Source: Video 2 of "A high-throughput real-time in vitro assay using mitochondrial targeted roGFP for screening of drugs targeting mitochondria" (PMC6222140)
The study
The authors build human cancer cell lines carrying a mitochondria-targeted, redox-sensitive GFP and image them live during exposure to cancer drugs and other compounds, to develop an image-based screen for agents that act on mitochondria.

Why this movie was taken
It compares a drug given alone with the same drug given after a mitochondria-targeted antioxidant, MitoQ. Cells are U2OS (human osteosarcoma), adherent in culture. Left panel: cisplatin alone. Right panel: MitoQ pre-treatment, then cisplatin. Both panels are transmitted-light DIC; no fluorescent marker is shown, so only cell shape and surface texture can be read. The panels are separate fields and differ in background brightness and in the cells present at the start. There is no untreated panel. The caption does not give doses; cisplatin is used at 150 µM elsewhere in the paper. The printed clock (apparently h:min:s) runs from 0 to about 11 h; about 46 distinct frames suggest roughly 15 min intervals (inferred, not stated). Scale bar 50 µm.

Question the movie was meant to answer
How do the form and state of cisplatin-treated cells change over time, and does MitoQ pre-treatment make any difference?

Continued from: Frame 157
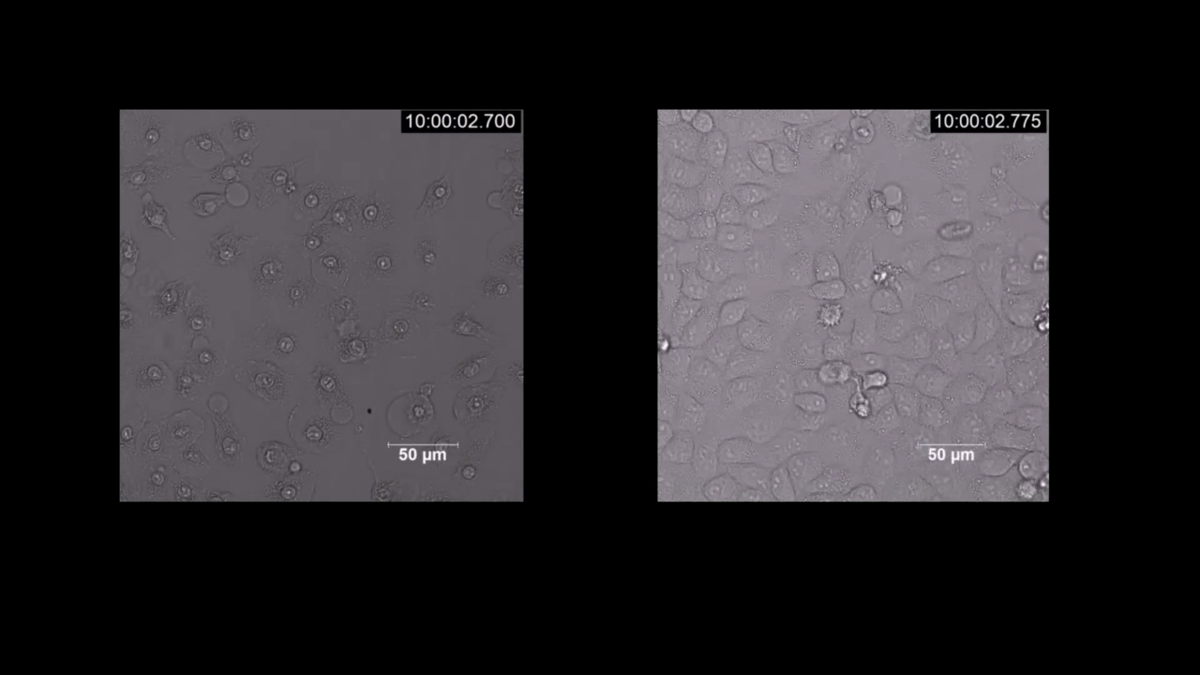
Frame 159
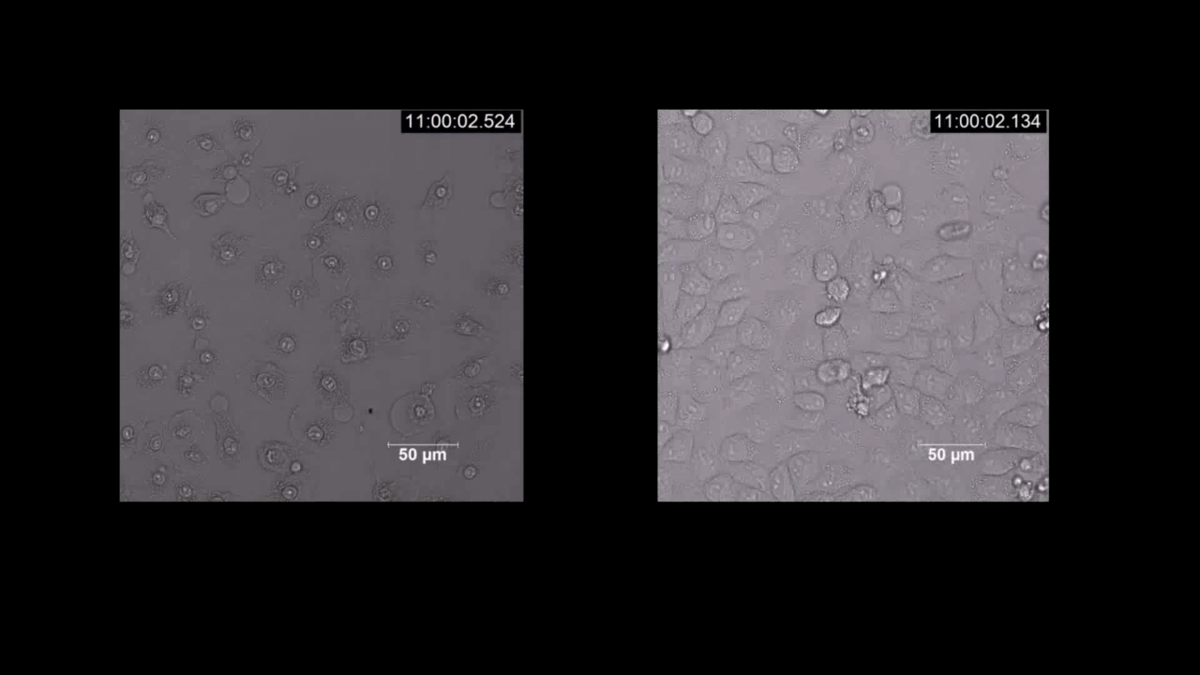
The MitoQ-pretreated cells are still dying in small numbers within a sheet that stays attached. Among the clustered blebbed cells, the short-necked lobe breaks into a knobbly mass and its granular neighbour spreads into small bodies. The bright granular remnant above them shrinks. In the lower corner the cell that had ballooned by 10 h is gone and compact round bodies occupy the area, as when a swollen cell collapses and its neighbour fragments. Caspase-driven contraction and fragmentation followed by swelling fit this, though neither caspases nor permeability is measured. Beside the former spread pair, one cell is now lumpy and raised, and a smooth, compact oval sits where the spiky cell was; the spiky cell may have lost its projections, or these neighbours may have shifted. Near the top of the field, one member of a long-flat daughter pair rounds up. Flat neighbours keep their borders and nucleoli.

Cisplatin-only cells stay collapsed, isolated and undividing. One blister is still enlarging, to about 17 µm, while another has shrunk to an irregular scrap, so these cells hold their positions yet remain unable to regulate volume. The fields still differ as MitoQ protection would predict, but without matched starts or an untreated control this is not proof.

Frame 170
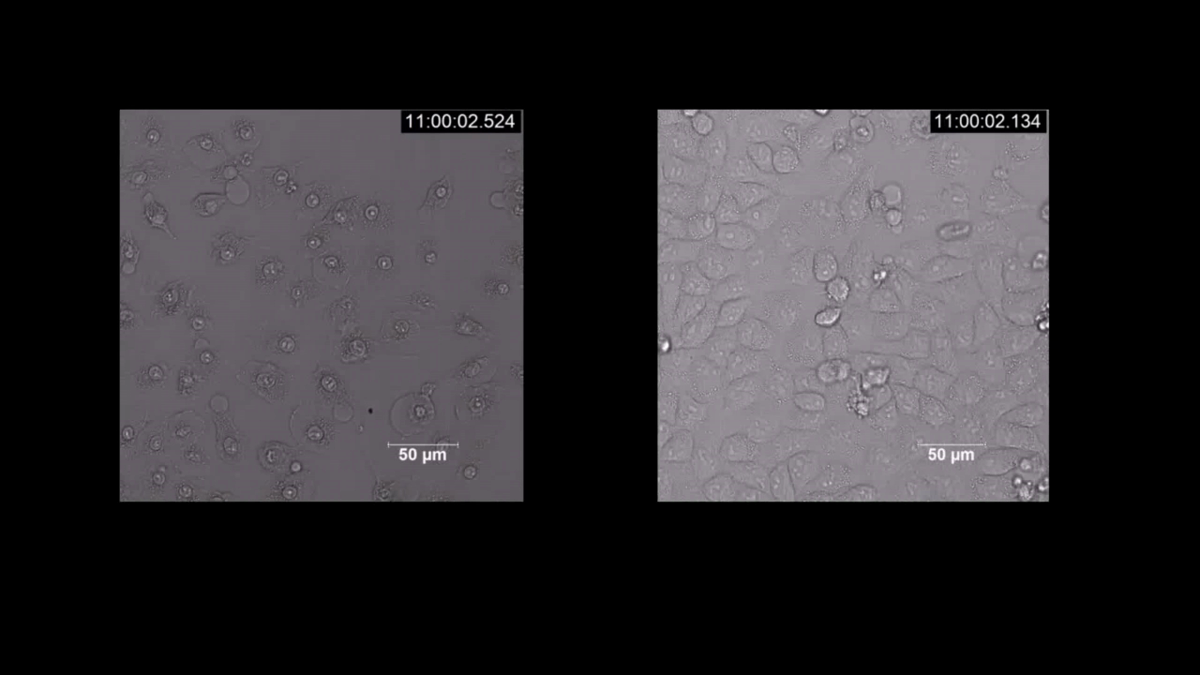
Neither population changes, because both clocks still read 11 h. This is the same moment with finer detail, so the stillness says nothing about arrest, survival or slower death.

The finer detail does sharpen the state of the cisplatin-only cells. Broad, rounded outlines still surround some of the granular centres, including one balloon about 30 µm across, but around others that were encircled at 6 h only a ragged granular fringe is left. The plasma membrane probably ballooned around these cells while organelles stayed gathered at the nucleus, and some balloons have since leaked or collapsed, which fits failed volume control and a necrosis-like injury. A thin, still-attached margin could look similar, and neither membrane rupture nor ATP loss is measured. The centres have held the same places for about five hours, whereas several MitoQ-pretreated cells have crawled or been pushed over the same time.

The MitoQ-pretreated cells remain mostly a spread sheet with visible borders and nucleoli, and the blebbed minority is unchanged. The streaked oval body is also unchanged; having stood there since the start, it gives no evidence of mitotic delay.

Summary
U2OS cells rely on adhesions, cortical actin and ion pumps for their shape. Platinum-DNA damage and mitochondrial oxidants can undermine all three.

In cisplatin alone, injury is early. Within the first hour raised and long-edged cells gave way to compact granular centres, and at least eight smooth membrane blisters, about 13–17 µm across, appeared. From about 3 h broader balloon-like outlines formed around whole cells. By 6 h nearly all cells were isolated, with organelles gathered around a distinct nucleus, and these centres then stayed in place, without division, to 11 h. Swelling did not simply stop: one blister grew from about 10 µm at 7 h to 17 µm at 11 h, while others shrank or lost their outlines. This resembles necrotic failure of volume control more than apoptosis.

MitoQ-pretreated cells stayed mostly spread in a nearly continuous sheet to 11 h, and divisions continued until at least 9–10 h, when a cell with a metaphase-like plate was replaced by two spread daughters. One cell blebbed by 1 h; from 5–6 h a minority blebbed, shrank or fragmented, as in apoptosis, and some then ballooned.

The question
The movie answers partly. With cisplatin alone, cells collapse and blister within 1–4 h, and the 6–11 h frames add mainly growth and loss of balloons. With MitoQ first, most cells at 6, 10 and 11 h are still spread, with clear borders and nucleoli, beside a blebbed minority, and cells still divide. The difference is large and fits protection. Its cause remains uncertain: the fields are single, began with different cells, the MitoQ field is denser, and neither untreated nor MitoQ-only cells are shown. DIC also cannot measure oxidants, caspases or membrane integrity, so neither mechanism nor death type is settled.

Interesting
First, cisplatin-only cells blister within an hour while staying attached. That is probably too fast for p53-driven transcription alone, so direct mitochondrial or membrane injury, or drug added before the clock began, are possible. Membrane may be lifting from a weakened cortex as water enters. I am confident of the blisters, less of the cause. Propidium iodide, annexin V, an ATP sensor and caspase or necroptosis inhibitors, filmed from drug addition, would test it.

Second, some MitoQ-field cells bleb first and balloon later: a contracted cell becomes a smooth balloon between 5 and 6 h and then a compact remnant, and a corner cell repeats this between 9 and 11 h. This is the order expected of apoptosis passing into secondary necrosis (PMC5216131). MitoQ might therefore change the route of death as well as its frequency. The order of shapes is fairly certain, the mechanism is not. Caspase and propidium iodide reporters in the same cells would decide.

Third, blebbing in the MitoQ field clusters among neighbours, some near cells that had recently rounded or divided. Damaged cells may die during or after mitosis, sisters may share a fate, or dying cells may affect neighbours. Confidence is low because lineages are inferred at hourly steps. Frequent imaging with H2B and caspase reporters, with or without a CDK1 inhibitor, would separate these.

